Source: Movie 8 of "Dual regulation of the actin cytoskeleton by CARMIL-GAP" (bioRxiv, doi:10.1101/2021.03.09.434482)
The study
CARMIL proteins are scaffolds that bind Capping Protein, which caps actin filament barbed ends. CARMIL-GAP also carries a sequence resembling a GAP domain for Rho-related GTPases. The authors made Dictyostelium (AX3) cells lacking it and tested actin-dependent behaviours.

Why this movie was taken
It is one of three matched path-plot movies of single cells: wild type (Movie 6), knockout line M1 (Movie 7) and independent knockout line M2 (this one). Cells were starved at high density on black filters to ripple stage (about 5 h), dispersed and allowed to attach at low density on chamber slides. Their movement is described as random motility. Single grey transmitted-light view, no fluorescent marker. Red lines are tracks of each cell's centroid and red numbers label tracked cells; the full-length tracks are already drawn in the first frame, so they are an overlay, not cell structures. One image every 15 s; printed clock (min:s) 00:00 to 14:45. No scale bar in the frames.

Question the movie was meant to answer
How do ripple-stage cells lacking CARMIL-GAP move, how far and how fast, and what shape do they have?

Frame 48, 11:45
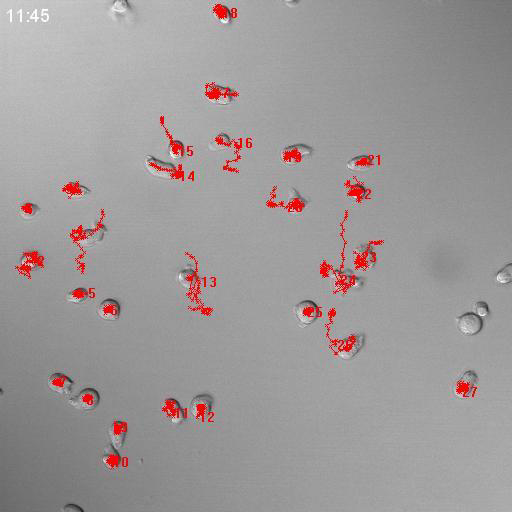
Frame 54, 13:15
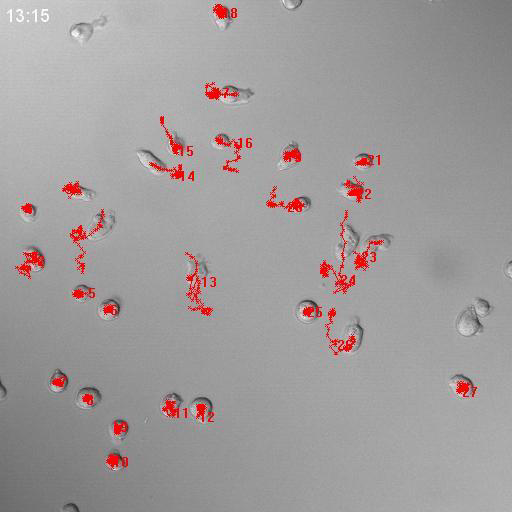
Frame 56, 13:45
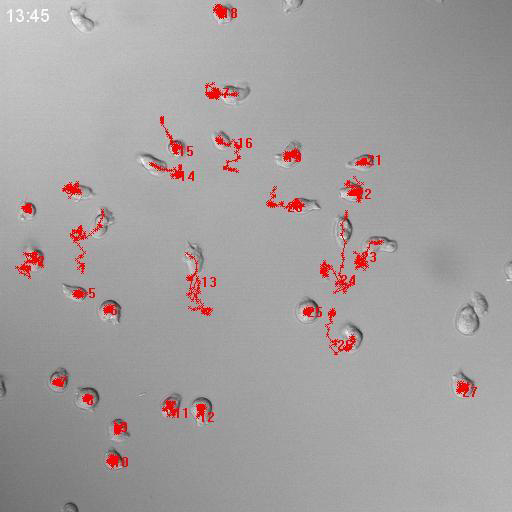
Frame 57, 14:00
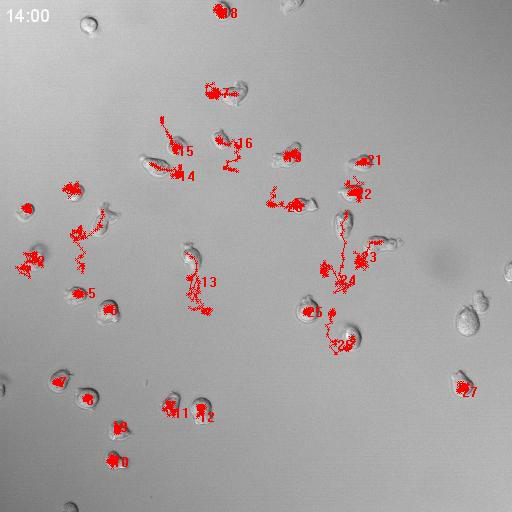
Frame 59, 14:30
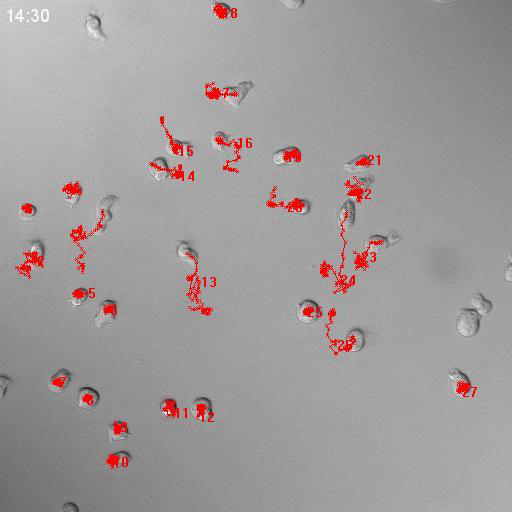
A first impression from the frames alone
Running is concentrated in the last third of the movie, so motility may be delayed rather than absent. Frames: 14 elongates from 10:30, 17 and 4 elongate and move from about 11:45, 23 leaves its knot by 13:00, 24 starts its long run at 12:30-13:15, and 13 makes its clearest advance from 13:15. Earlier runs (15 near 02:30, 26 and 20 near 06:15-08:30) are more scattered. Inference: the cells may be recovering from replating, catching up in development, or answering a shared weak signal. A whole-movie average would hide such a change, and the notes treat these runs as separate events.

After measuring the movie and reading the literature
Late runs come from a few mutant cells
In one 15-minute film of mutant amoebae the longest runs come late, but only a few cells carry them, no more cells run late than early, and neither the sister mutant nor normal cells speed up, so delayed motility is not supported.

First, what could not be tested: time since plating, a longer film and developmental markers are not available, and each line has one field here. Some measures also go against my reading, and they are given below.

Do cells lacking CARMIL-GAP start moving late, so that a 15-minute average hides recovering motility? The runs are real. Five of six named M2 cells reach their largest 2-minute displacement between 11 and 14 minutes; the sixth, 17, peaked near 1.8 minutes. Of 15 cells that ever run, 8 peak in the last third. Time spent running faster than 6 um per minute rises from 0.09 to 0.15, p=0.018 when cells are shifted in time independently, and runs get longer, 1.12 to 1.61 minutes. Close views show 14 stretching west and 23 and 24 leaving a shared contact.

The step to the population is not supported. Only 15 of 27 cells move more late than early, the median is 3.57 and 3.54 um, and the paired test gives p=0.16. Cells that run number 11, 10 and 10 of 27 by thirds, and run onsets 8, 12 and 9. Dropping cell 24 raises the p value for the mean to 0.17, and for running time to 0.06-0.14. Other thresholds give p from 0.02 to 0.17, and the window was chosen after looking. A 1.5-fold rise in all cells would be found 97-98% of the time, a 1.2-fold rise often missed.

The matched movies do not repeat it. In M1 only 7 of 25 cells go up and displacement falls slightly. Wild-type speed falls from 14.5 to 11.7 um/min by a coarser measure.

The likeliest reading, about 70%, is chance clustering of intermittent runs. That is an inference: lone wild-type Dictyostelium have heavy-tailed speeds with minutes-long memory and switch movement patterns without a cue. Recovery from replating is weakened because 4 of the 6 named cells (4, 13, 17, 24) had run earlier, though 14 and 23 had not. A shared cue has a hint, with four of six heading north or north-east (p~0.08), but quadrants do not rise together. Developmental delay is weakened by roughly normal CAR1, although the authors leave open a developmental contribution to the streaming defect.

The paper draws these tracks in Fig. 7A3 and reports averages of 45.2% and 44.1% of wild type; nothing I read plots speed against time. What remains is ordinary uneven running, seen in this mutant.

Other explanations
1. Recovery from dispersal and replating (about 12%). For: last-third mean and run length are highest in M2. Against: runs at 1-3 min in 4, 15 and 17; M1 and wild type slow rather than speed up. Needed but not possible here: a longer film with known time since plating.
2. Shared weak signal or local contact (about 10%). For: 23 and 24 leave their contact almost together; four of six named cells head north to north-east (13, 24, 4, 23), resultant 0.65, p~0.08; all 27 cells 0.33, p~0.05. Against: 14 goes west, 17 east; quadrants do not rise together (-0.28 to 0.21); variance of the population mean no larger than in shuffled cells, p=0.20-0.62. No cAMP readout exists.
3. Developmental catch-up (about 4%). Against: ~5 h to ripple stage for WT and both KOs and roughly normal CAR1. For: the authors cannot exclude misregulated GTPases needed for development in the streaming defect. Needs marker time courses, not available.
4. Measurement artefact as whole cause (about 4%): overlay and touching cells add error, but the runs are plain in the pictures.

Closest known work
Nearest: PMC2444018 (opened, passages): lone Dictyostelium at low density, heavy-tailed speeds with slow correlation time 1.8 min vegetative and 3.8 min at 5.5 h starved; cells settled 10 min before filming. Same: uneven spontaneous running. Differs: wild-type AX2, not this mutant. PMC2581918 (opened, passages): cells switch spontaneously between shape patterns lasting 10-20 min; wild type and PI3K/PTEN mutants. PMC9270954 (opened): journal version of the source, averages only. Left as new: only that uneven running is also visible in this mutant. PMC4938087 and PMC3547869 were seen in search only, not opened; leads for a shared signal.

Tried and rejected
First tracks swapped 14/15 and 23/24 and M1 5/6; fixed with anchors. Whole-frame drift test rejected as dominated by the overlay and replaced by median cell drift. Removing all six named cells gives 3.18/3.70/2.96 um, but this is circular because they were picked for running late. A second turnover peak near 10 min in wild type, quadrant correlations -0.16 to 0.57, hints at a roughly 6-min rhythm; barely two cycles, not pursued.

